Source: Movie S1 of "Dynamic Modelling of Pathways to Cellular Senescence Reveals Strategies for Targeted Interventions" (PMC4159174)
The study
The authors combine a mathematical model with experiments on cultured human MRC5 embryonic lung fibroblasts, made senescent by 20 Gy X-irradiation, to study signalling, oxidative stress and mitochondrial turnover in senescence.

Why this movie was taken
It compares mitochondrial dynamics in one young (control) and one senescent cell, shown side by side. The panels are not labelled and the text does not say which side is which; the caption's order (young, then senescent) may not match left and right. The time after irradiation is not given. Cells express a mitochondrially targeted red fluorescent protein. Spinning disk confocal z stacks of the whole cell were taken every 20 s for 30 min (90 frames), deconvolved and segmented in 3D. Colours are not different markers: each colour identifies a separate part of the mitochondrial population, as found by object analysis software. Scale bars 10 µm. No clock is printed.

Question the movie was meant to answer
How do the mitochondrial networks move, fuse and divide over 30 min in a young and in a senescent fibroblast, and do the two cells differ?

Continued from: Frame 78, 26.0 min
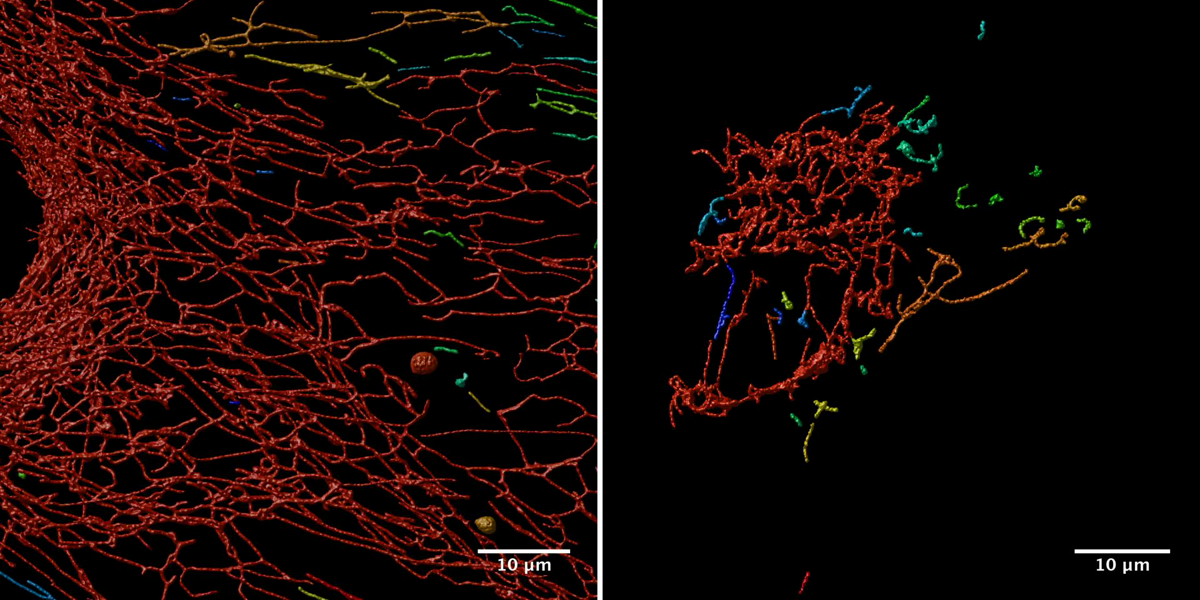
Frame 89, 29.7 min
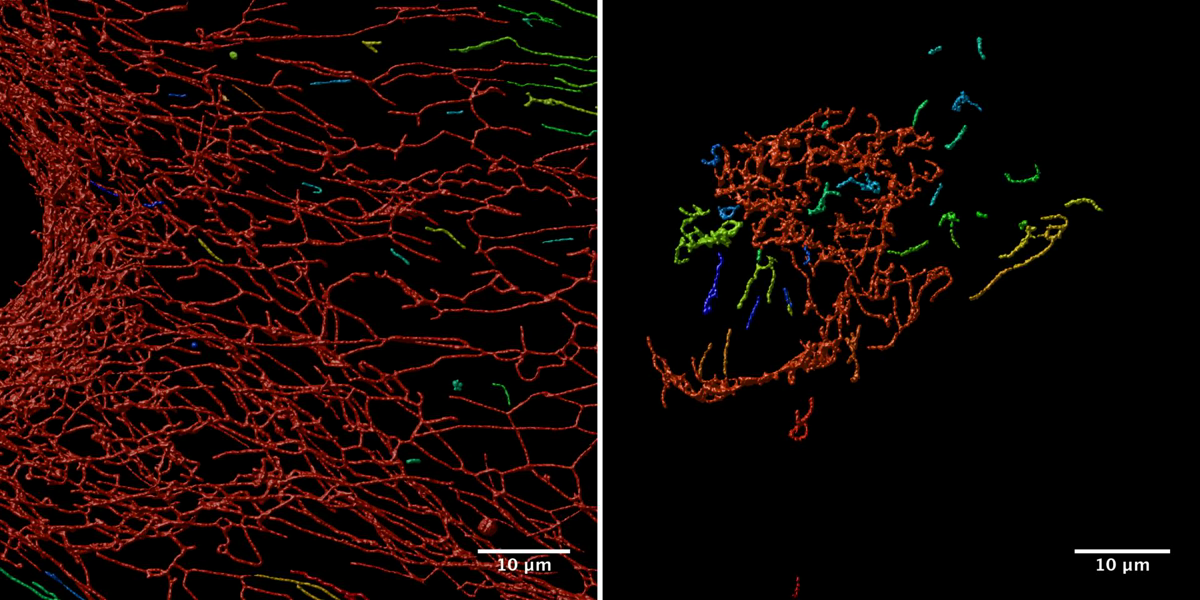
The larger fibroblast resolves one swollen mitochondrial body and keeps the other. The body nearer the nucleus, still about 3 µm across at 26.0 min, tapers into an adjoining tubule at 26.3 min, shrinks at 26.6 min and is gone by 27.3 min, leaving a thickened tubule in its place. Draining into that tubule, with fusion and loss of excess volume, is likelier than mitophagy, which usually takes longer. The outer body stays round and about 2 µm across through 29.7 min; its link to the network is intermittent, so contact and fusion cannot be told apart. The edge strand repeatedly separates and rejoins while the main network stays whole.

The smaller fibroblast reroutes its connections. Its branched arm rejoins the perinuclear network by about 27.3 min, then loses its outer tubule, which joins the distant looped cluster by 29.0 min, consistent with fission followed by fusion. The strand bridging the nucleus breaks by 27.3 min and stays broken, leaving the rim attached through the opposite flank. That attachment is fragile: the rim is separate at 28.0 min and partly so at 28.7 min, each time rejoining within 20 s. A flank cluster is separate from 29.3 to 29.7 min. The exported tubule lingers at the field edge, so its transport has slowed or paused.

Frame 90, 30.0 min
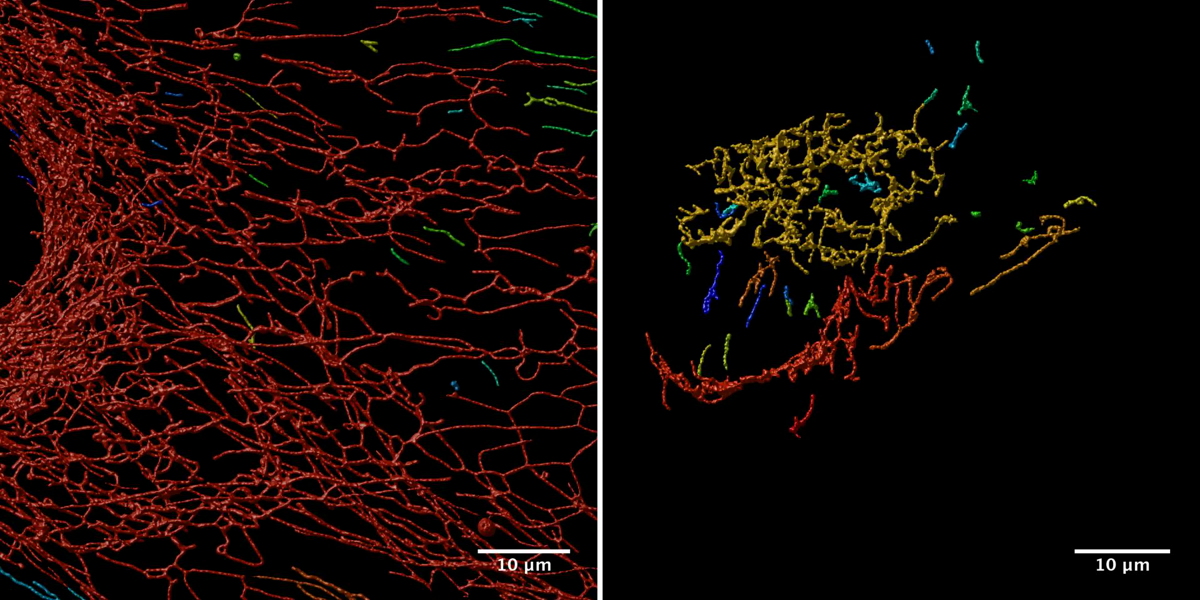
The smaller fibroblast ends the movie with its network divided again. The lower nuclear rim was attached only through one flank after the bridging strand failed, and that link is now broken too, so rim and upper network are separate objects. The flank cluster that was separate at 29.7 min has already rejoined the upper network, so its isolation was brief. The looped peripheral cluster keeps its newly gained tubule, and the exported tubule's trailing end has left the field. With no later frame, I cannot tell whether the rim will rejoin, as it has before.

The larger fibroblast's main network stays whole while a strand about 4 µm long becomes separate. Its outer swollen body remains compact, about 2 µm across, so the damage or stress behind it has not been fully reversed more than twenty minutes after it formed.

Over 30 min both cells remodelled. The larger, probably senescent one buffered breaks through redundant connections; the smaller depended on a few junctions. One cell of each kind cannot establish a general difference.

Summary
Each fibroblast continually reshapes its mitochondria. From other work, fusion shares contents between tubules, fission frees pieces, and motors pull tubules along microtubules.

The larger cell kept one dense main network from 0 to 30 min, although strands and short pieces repeatedly left and rejoined. Parallel tubules and cross-links probably bypass each break. Local rounding appeared within 20 s at 7.8 min, at a second site by 8.4 min, and again at 19.6 min. The second burst briefly isolated tubules, then gathered into one body, which tapered into a neighbouring tubule at 26.3 min and was gone by 27.3 min. The outer body from the first burst shrank from about 3 to 2 µm by 23 min and was still compact at 30 min.

The smaller cell's network repeatedly divided and rejoined. Its lower rim and upper network were separate objects in about a quarter of frames, including 1.3–2.7, 8.8, 17.2–17.9, 18.9–19.6 and 30 min, and most breaks lasted a minute or less. It probably depends on a few junctions around the nucleus. A distant branch linked with the network by 14.2 min, its outer end compacted by 16.9 min, and another tubule was stretched, cut and carried outward at 22.9–26 min.

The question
The movie answers partly. Both networks move and show changes consistent with fusion and fission, and these two cells clearly differ. The larger cell typically holds about nine-tenths of its displayed mitochondria in one network. The smaller cell's largest part typically holds about two-thirds and falls to about a fifth at 3.4 min, its network changing between whole and divided.

Enlargement and high connectivity suggest that the larger cell is senescent, but the panels are unlabelled. Nor does stable connectivity show slower fusion or fission, because redundancy can hide events. Contacts below resolution, segmentation gaps, 20 s sampling and the cropped larger cell limit rate estimates. One cell per condition cannot establish a general difference.

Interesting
1. The larger cell rounds mitochondria in focal bursts (7.8–8.4 and 19.6 min), and the bodies have different fates: one drains into a tubule in about a minute, while the outer one shifts less than 3 µm and persists for over 20 min. This could be matrix swelling in a tethered mitochondrion. The rounding is clear, the cause uncertain; light alone can reversibly bead mitochondria in fibroblasts stained with red dyes (PMC11853634), and calcium entry can do so within seconds (PMC13627768). Image calcium and membrane potential, inhibit permeability transition with cyclosporin A, and vary the light dose.

2. The smaller cell often splits between the nuclear rim and upper network, usually for a minute or less. A few junctions may control content sharing. I am moderately confident of the recurrence, less so of real fission. Photoactivate matrix GFP on one side and image Drp1.

3. The smaller cell's lower nuclear rim moves about 9 µm over 30 min, while the upper network moves about 4 µm the same way and the distant branch shifts that way and inward. The rim therefore closes on the upper network by only about 5 µm. The cell or nucleus may be moving, rotating or contracting, or the rim may be sliding over the nucleus; movement of the whole field could add to the shared part. The displacement is clear, the cause a guess. Label DNA, microtubules and the cell edge, then inhibit myosin II or dynein.

